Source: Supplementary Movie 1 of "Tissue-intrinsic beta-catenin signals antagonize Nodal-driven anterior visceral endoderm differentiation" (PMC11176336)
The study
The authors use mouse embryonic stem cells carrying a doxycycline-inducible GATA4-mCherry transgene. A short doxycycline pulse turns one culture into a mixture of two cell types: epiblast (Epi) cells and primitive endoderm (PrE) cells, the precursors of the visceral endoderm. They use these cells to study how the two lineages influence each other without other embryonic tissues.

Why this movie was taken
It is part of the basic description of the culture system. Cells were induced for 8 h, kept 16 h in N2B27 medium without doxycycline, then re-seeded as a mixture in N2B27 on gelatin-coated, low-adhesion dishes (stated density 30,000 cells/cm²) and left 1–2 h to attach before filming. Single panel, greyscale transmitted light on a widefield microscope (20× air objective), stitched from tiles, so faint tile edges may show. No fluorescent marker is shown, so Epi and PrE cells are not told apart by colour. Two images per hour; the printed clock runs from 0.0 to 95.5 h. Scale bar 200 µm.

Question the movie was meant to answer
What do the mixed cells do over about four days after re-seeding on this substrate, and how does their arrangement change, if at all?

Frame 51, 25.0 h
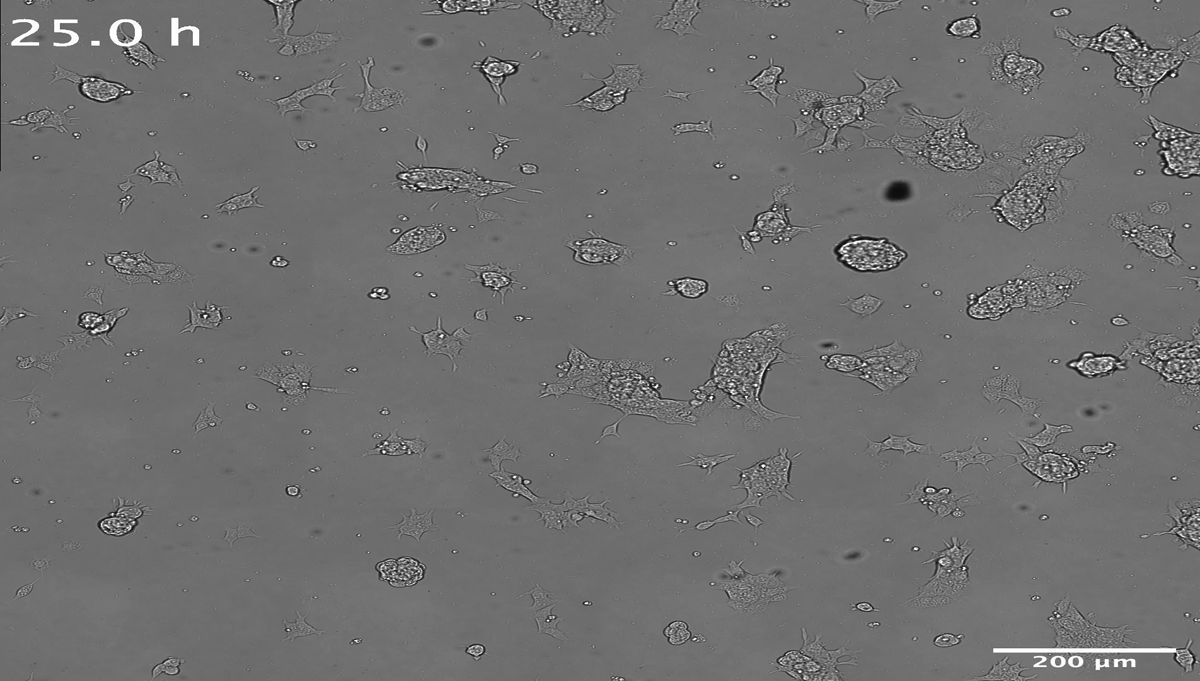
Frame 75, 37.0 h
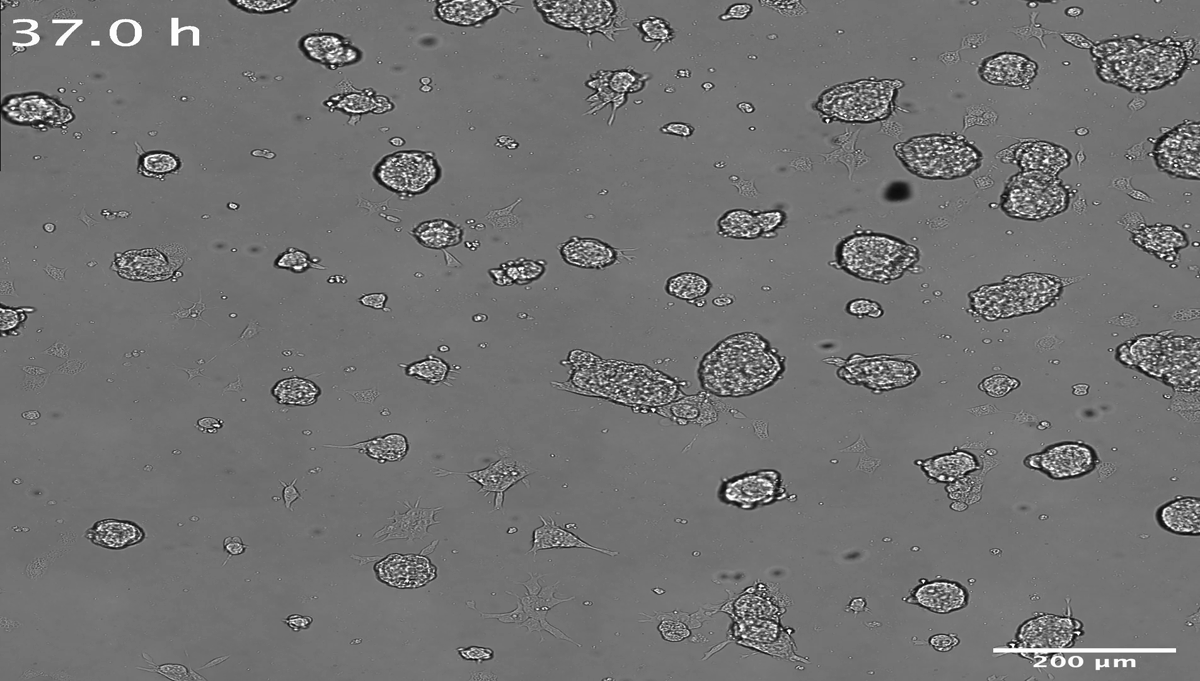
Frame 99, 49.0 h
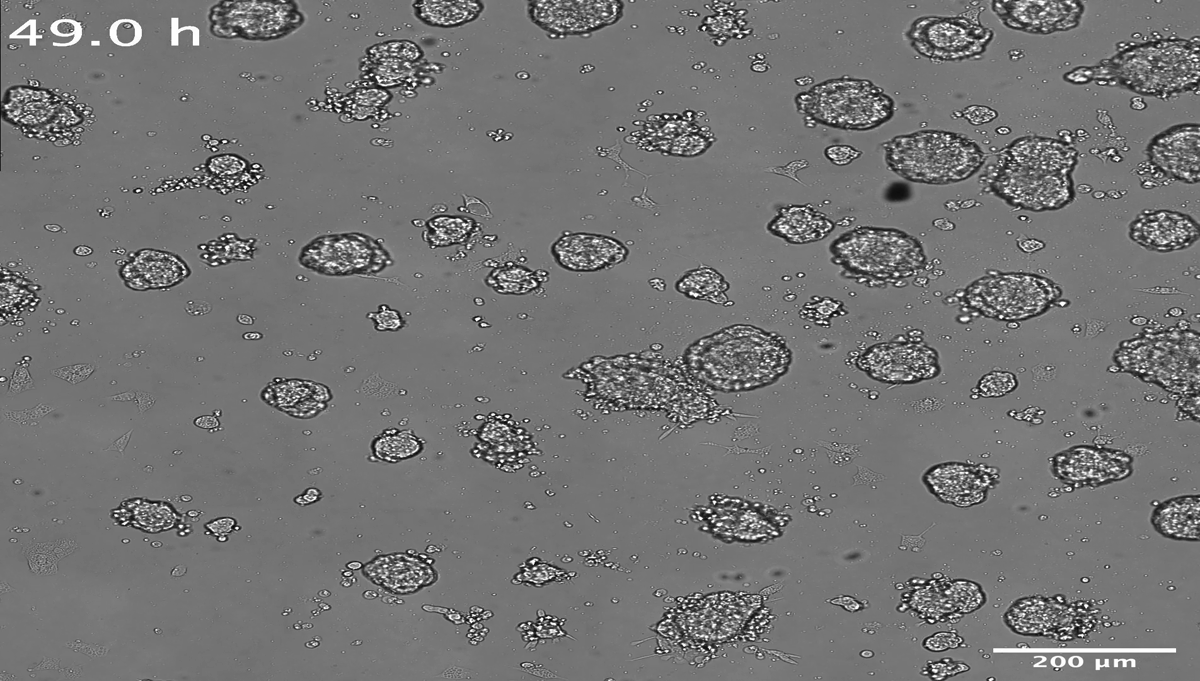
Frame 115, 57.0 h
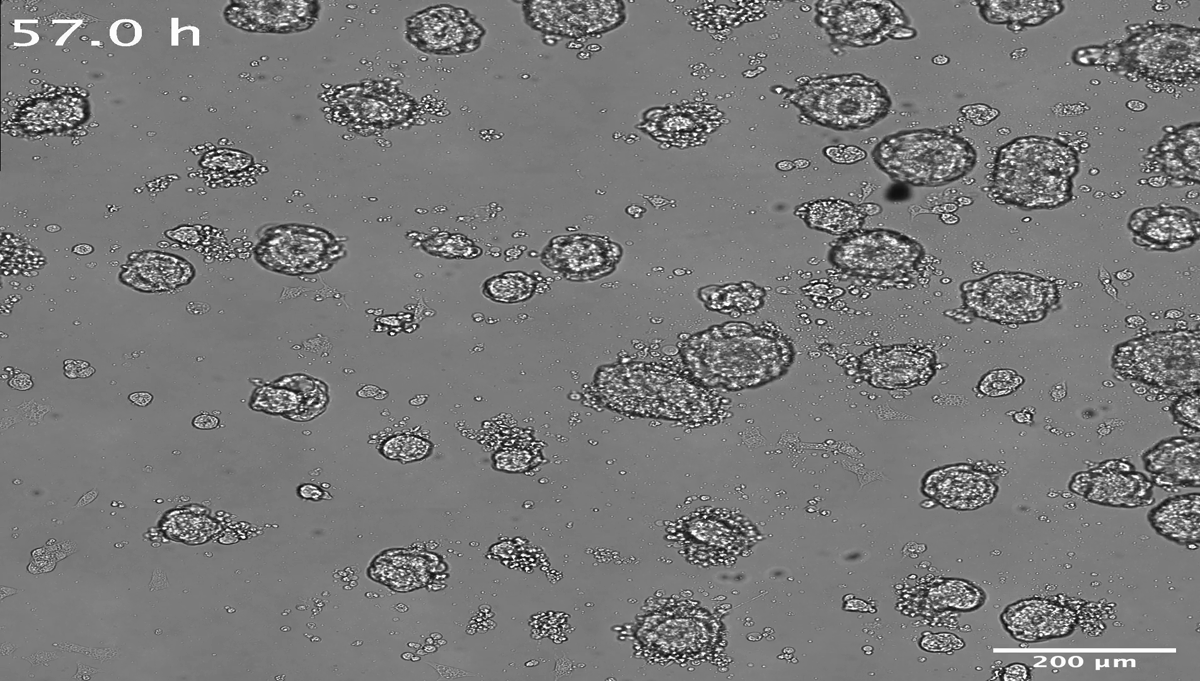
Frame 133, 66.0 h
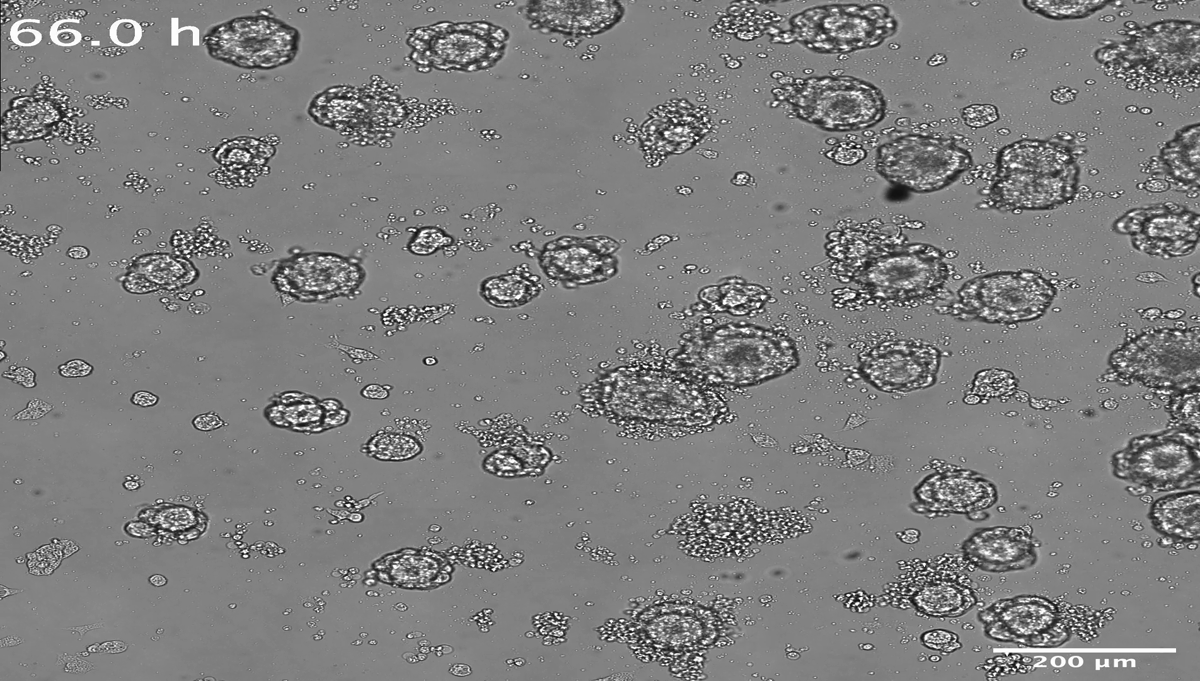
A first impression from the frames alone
Rims and central foci appear at similar clock times although compaction differs by about 30 h. Seen: the pointed colony is a mound by about 19 h, the band is evenly thick by about 33 h, the right-hand central colony is oval by 35 h, and the left-hand central one pulls off its last anchors only at about 53 h. Yet rims, inner masses and foci become readable in all of them at roughly 49-66 h. The delay from rounding to layering thus shrinks from about 40 h to little more than 10 h. Inference: layering may be timed by cell state since the doxycycline pulse (PrE maturation, exit from naive pluripotency) rather than by time spent as an aggregate. Better optical visibility as aggregates thicken could mimic this.

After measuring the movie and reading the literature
One early-rounding cell clump layers no sooner
One of 17 measured stem-cell clumps rounded up about 20 hours before most others yet showed its outer layer no sooner, but among the remaining clumps later rounding tended to go with later layering, so the movie does not establish that an internal clock sets layering.

Tests this claim needs and lacks: lineage, laminin or lumen markers over time, a second time-lapse, and re-seeding at different delays. None is available. The test I could run, rim time against rounding time, does not support a general clock without one colony.

Mixed epiblast and primitive-endoderm cells spread, gather into flat colonies, round up, and later show an outer rim, an inner mass and a dark centre. The first reader saw that one pointed colony rounded early but layered no sooner than others, and proposed a clock from the doxycycline pulse.

That colony behaves as described. It is a tight mound by 15-18 h. Its edge contrast is at plateau by 24 h, yet its rim is clear only at 59-61 h in two blind passes and its dark centre at 54-58 h. The band and right central aggregate round at 35-38 h and show rims at 49-57 h. The left central one frees its last anchors near 54 h and has a clear blind rim only at about 72 h. Delays thus run from 42 h to 14-18 h.

But it is 1 of 17. Thirteen of 17 rounded between 33 and 39 h, so there is little natural variation to test. Rims inside the claimed window: 10 of 17 in the first pass, 10 of 12 when passes are combined. The first pass found no correlation (0.18, p=0.50). Combining both passes and leaving out the early colony, later rounders did layer later (rho 0.73, p=0.017, slope 0.62 +/- 0.22, n=10), which goes against a clock. Including it, the slope is 0.29 +/- 0.19. Retest agreement was moderate (rho 0.62, 4.4 h), so neither result is firm.

Late rounders mislead too: two of them contain thick cores by 19-31 h, so their late rounding is fusion or release of older tissue. Visibility contributes, because the background brightens and noise rises between about 44 and 68 h, but does not easily explain the early colony. Size did not predict rim time. All cells share the same pulse, medium change and seeding, so the pulse cannot be singled out; any cause is untested.

The paper shows the normal sequence (Fig. 1b, Supplementary Fig. 2b), end-point layers (Supplementary Fig. 1) and a population marker time course (Fig. 3m), without per-aggregate timing. The other movie opened is a fixed specimen. The nearest work already ties cavity timing to naive-state exit in pre-formed aggregates (PMC8185375). What is left is one early colony that waited: an ordinary lead, not a finding.

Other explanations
1. Clock from the pulse or from leaving 2i+LIF (first reader), about 18%. For: D waits 42 h and still layers in the common range; slope with D included is well below 1 (0.29 +/- 0.19, n=11). Against: one colony of 17; without D the slope is 0.62 +/- 0.22 and differs from zero; rim times spread 47-72 h (41 to >69 h in pass 1); time since pulse, medium change and seeding are identical for all cells, so the pulse cannot be singled out.

2. Constant delay after rounding, about 10%. For: D left out, SD of delay (6.0 h) is below SD of rim time (7.2 h). Against: D at 42 h; delays still 3-27 h in the others.

3. Optical visibility as main cause, about 14%, and a likely contributor. For: background grey rises 116 to about 129 and quiet-area noise 1.8 to 2.4-3.1 between about 44 and 68 h; debris hides rims; K and I go out of focus. Against: D's local contrast is at plateau by 24 h yet no rim is readable for about 30 h; U and F show rims at 47-49 h, before most of the rise.

4. Size, about 3%. Area at 39 h does not predict rim time (Spearman -0.17, p=0.53, n=16).

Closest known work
Nearest: PMC8185375 (opened): mouse ESC aggregates pre-formed for 24 h in naive conditions and then released; lumens scored against hours after naive-factor removal, holding the naive state abolishes lumens, larger aggregates are delayed. Same: cavity timing tied to cell state and not only to time as an aggregate. Differs: no PrE, Matrigel, no early/late rounding comparison. Left as new: only that one mixed Epi/PrE colony compacting about 20 h early in the same dish did not layer early.
PMC9534490 (opened): Epi/PrE aggregates form within 24 h, sort later, cavitate after a medium switch; LIF blocks the cavity. Aggregation time not varied.
PMC8677818 (opened): aggregates made first, dox given 24 h later; compartments form days after induction and not without dox. Three lines plus ExE.
PMC3994041 (opened): round, homogeneous embryoid bodies at day 3 polarise their outer PrE gradually by days 5-7.
PMC3991392 (search abstract only): basement membrane drives epiblast rosette and lumen.

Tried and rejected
First segmentation run gave no output; repeated at half resolution. Solidity as an automatic rounding clock failed for touching or debris-covered colonies, so rounding was read from strips. First tracker lost aggregates and was replaced; S, M, Z, X, V, Y and O were left out of the statistics; C (a fusion) and P (never clearly spread) have rim times but no rounding time. Radial kymographs gave a central-focus onset in A, B, D, E, F and J but no clean rim onset in irregular aggregates. O, X, V and Y were checked as further early compactors: X and Y fused, O left the tracking window, and V, a small one, was near-compact by about 25 h but not scored blind. A second blind pass with other frames and background-subtracted display weakened the clock reading.

